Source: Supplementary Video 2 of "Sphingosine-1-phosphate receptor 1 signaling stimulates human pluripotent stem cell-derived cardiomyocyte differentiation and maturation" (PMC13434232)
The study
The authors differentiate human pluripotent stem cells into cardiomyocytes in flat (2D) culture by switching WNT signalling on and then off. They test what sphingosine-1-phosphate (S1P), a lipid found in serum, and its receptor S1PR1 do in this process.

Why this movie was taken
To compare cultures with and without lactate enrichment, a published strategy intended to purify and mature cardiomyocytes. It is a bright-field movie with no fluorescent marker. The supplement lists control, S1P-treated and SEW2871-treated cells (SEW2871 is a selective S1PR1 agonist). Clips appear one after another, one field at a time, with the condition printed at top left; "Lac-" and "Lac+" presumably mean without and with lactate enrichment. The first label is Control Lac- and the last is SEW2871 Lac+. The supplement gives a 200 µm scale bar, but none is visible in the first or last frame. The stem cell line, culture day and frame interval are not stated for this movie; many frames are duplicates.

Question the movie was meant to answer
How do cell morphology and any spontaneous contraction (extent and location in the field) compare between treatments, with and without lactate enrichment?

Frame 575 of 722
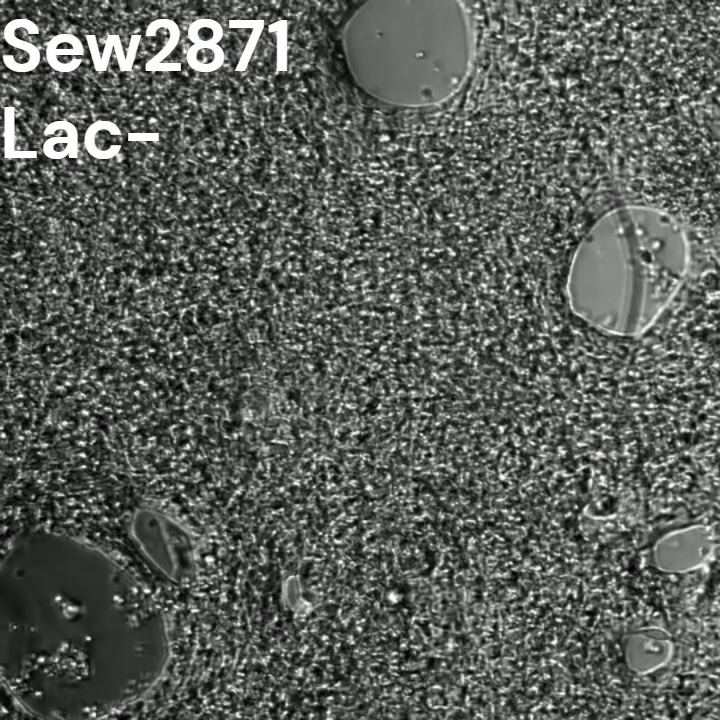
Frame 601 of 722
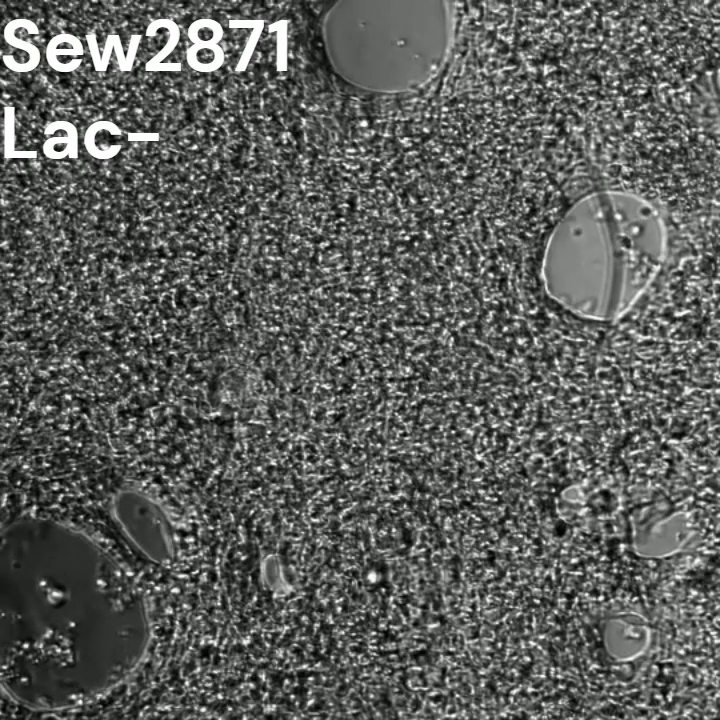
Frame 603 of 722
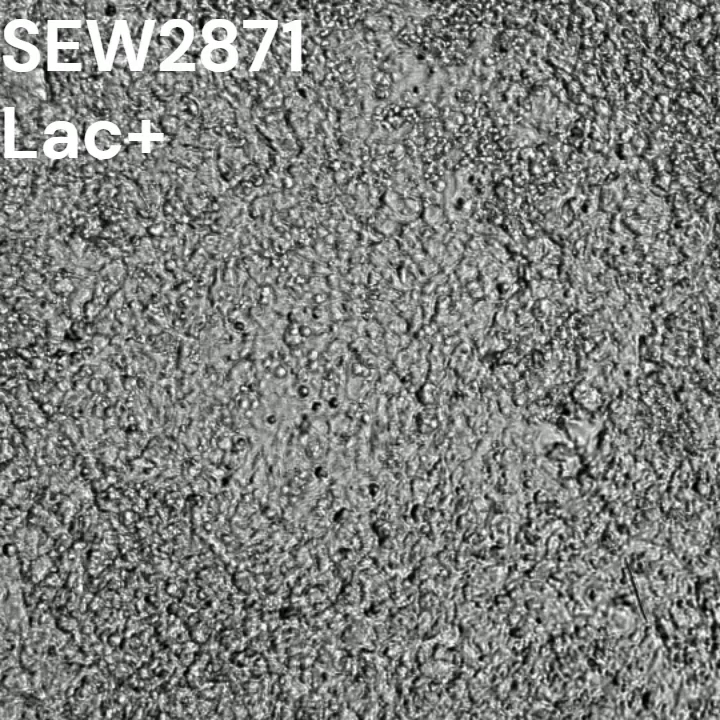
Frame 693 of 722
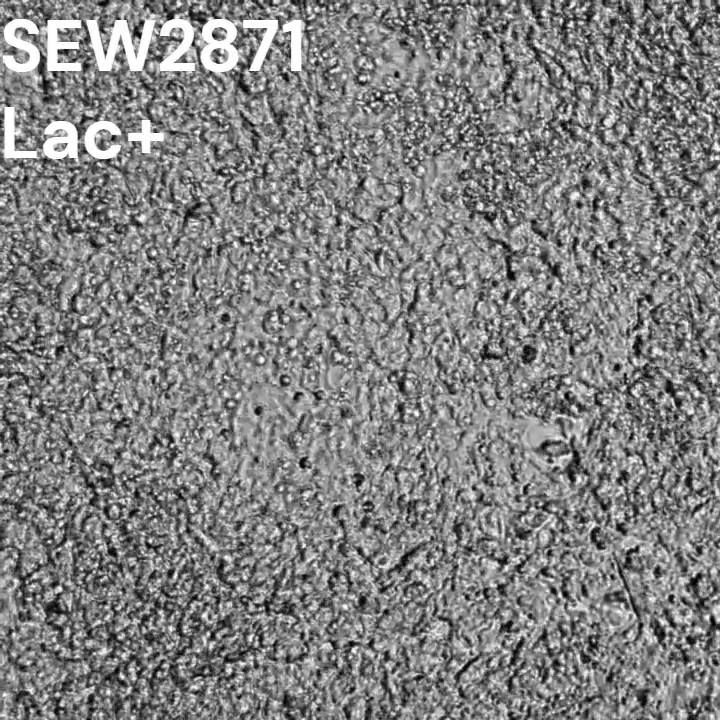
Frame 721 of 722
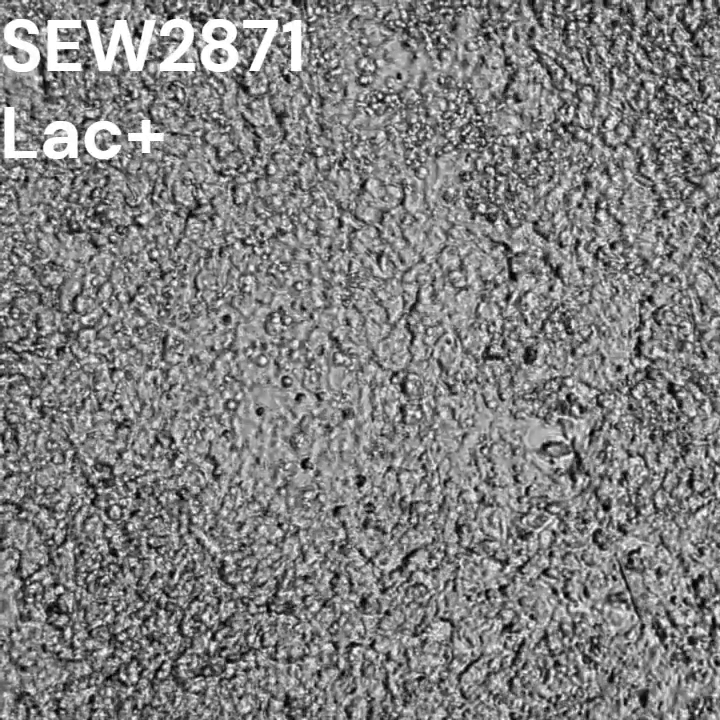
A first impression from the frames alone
Two dark creases seem to alternate, one appearing as the other fades, within each beat. In the close-ups a sharp dark crease lies in the upper part of this region at frames 618, 693 and 721, and faintly at 638. A second dark pit, lower and further left, is strongest at 603, 659, 679 and 700. With the roughly 25-frame cycle in the notes, the first group falls near peak upper-left displacement (frame 638 a few frames before it) and the second in the other part of the cycle. A closed sheet with no free rim buckles where it is compressed, so alternating creases would mean neighbouring patches shorten in turn. Passive dragging from outside the field would not easily do this. It could be a compression wave crossing the layer or two contractile patches taking turns. The sampling is sparse, and tilt or focus change could mimic dark creases.

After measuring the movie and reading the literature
Two creases alternate, but their tissue shortens together
In one beating sheet of lab-grown heart muscle cells, two dark marks take turns on all five beats, yet the tissue across both of them shortens at the same time, so the marks do not show two patches contracting in turn.

The crease height, calcium activity and strain inside each crease could not be tested, so what physically darkens is unknown. What can be tested goes against the first reader's explanation.

The sighting itself is right. In the SEW2871 lactate clip an upper crease and a lower pit take turns in 5 of 5 beats. After tissue motion is removed, their brightness traces mirror each other (r = -0.90), and the change is plain in raw crops. Whole-field sharpness and brightness hardly change. This is one field of one culture, and an exact loop of the clip, though unlikely, is not excluded.

The proposal was that neighbouring patches shorten in turn. Tracking small patches on either side of each mark shows that the tissue across both shortens at the same end of the beat, in 5 of 5 beats at each site: 2-5% at the upper and 5-8% at the lower, with repeat noise up to 1%. Local area falls and rises almost together. Both marks run in a similar steep direction, so the upper is dark when squeezed and the lower when extended. An upper fold and a lower gap or dimple would fit, but that is inference. One result leaves room for a different fold: the lower site is 1-3% shorter vertically when dark, although about 90% of random sites change in the same vertical sense.

The pair is not special. It is 176 px apart, and 93 of 107 strong spots flicker with the beat in two intermixed phase groups. Across those 93 spots darkness is hardly related to local compression, which also weakens any general fold story. Still clips show opposite-phase pairs too, so alternation alone proves little.

In the same movie S1P Lac+ has comparable numbers of strong spots (68 vs 84), and the nearly still controls have 3 and 0. Across the two other movies clips give 0-4, with lower magnification or little motion, so this is weak evidence.

The source paper uses this movie only for morphology and beating area, and Supplementary Fig. 3a shows stills. Uneven mechanics within a beat are already known in such monolayers (PMC9299844; PMC7511828). What remains is a small, real, probably surface-relief effect of an ordinary beat.

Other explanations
1) Neighbouring patches shorten in turn. For: strict alternation, 5 of 5 beats. Against: the two sites shorten together across the marks in 5 of 5 beats and area strain is in phase. About 5%.
2) Same tissue, alternating axes: the sheet shortens side to side in one state and up-down in the other, so differently oriented folds alternate. For: both sites lengthen vertically while shortening horizontally (5 of 5 at 48-72 px). Against: the two marks have similar orientation, the vertical change is 1-3%, and about 90% of random sites lengthen vertically too, so it is not specific. About 12%.
3) Compression wave. For: compression phase shifts right to left across the field. Against: the sites differ by one frame in strain phase but by about 12 in darkness. About 3%.
4) Whole-field focus change. Against: sharpness steady to about 4%, two opposite classes side by side. About 3%. Local height or tilt shading is untested and is part of the best explanation.
5) Passive dragging from outside the field: not excluded as the source of the motion, and compatible with the best explanation; about 7% as a distinct cause.

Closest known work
Nearest opened: PMC9299844: hiPSC-cardiomyocyte monolayers on rigid dishes show locally uneven, multiphasic motion despite uniform action potentials; in its model some cells shorten while neighbours are stretched. Same: uneven mechanics within a beat. Left as new: only the visible alternating dark marks, and here the two sites shorten together.
PMC7511828 (opened): contraction and relaxation waves in hiPSC-CM sheets by motion vectors, with a possibly passively stretched centre; no folds or shading.
PMC6018151 (abstract only): contracting actomyosin sheets buckle; not cells, not cyclic.
Six searches found no report of alternating creases in a beating sheet, nor did a seventh; the search covers titles and abstracts only.

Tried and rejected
Antiphase alone as evidence: still clips also give both signs (27 vs 28 loadings in Control Lac-; many opposite pairs in near-motionless Video 3). Best-of-six direction correlation: 0.94 for the lower site, but 30% of random sites equal it. The upper site's darkness lags areal compression by about 4 frames. Accumulated flow drifts up to 2 px and its 25-60 px area strain gave weak or wrong-sign correlations, so direct tracking replaced it. First direct tracking was limited to whole pixels, about 2% steps; repeated with subpixel fitting. Random-site null: the shared shortening is not typical of the field (33-39% of sites negative at 155 and 0 degrees); but the upper site's size lies inside the 5-95% range, and the lower is only at or just beyond its lower edge. Lower-site orientation varied between beats at the loosest threshold (30-78 degrees). Dark peaks versus bright pulses (26 vs 1) used unequal thresholds; with really dark level only 7 of the 26 remain.

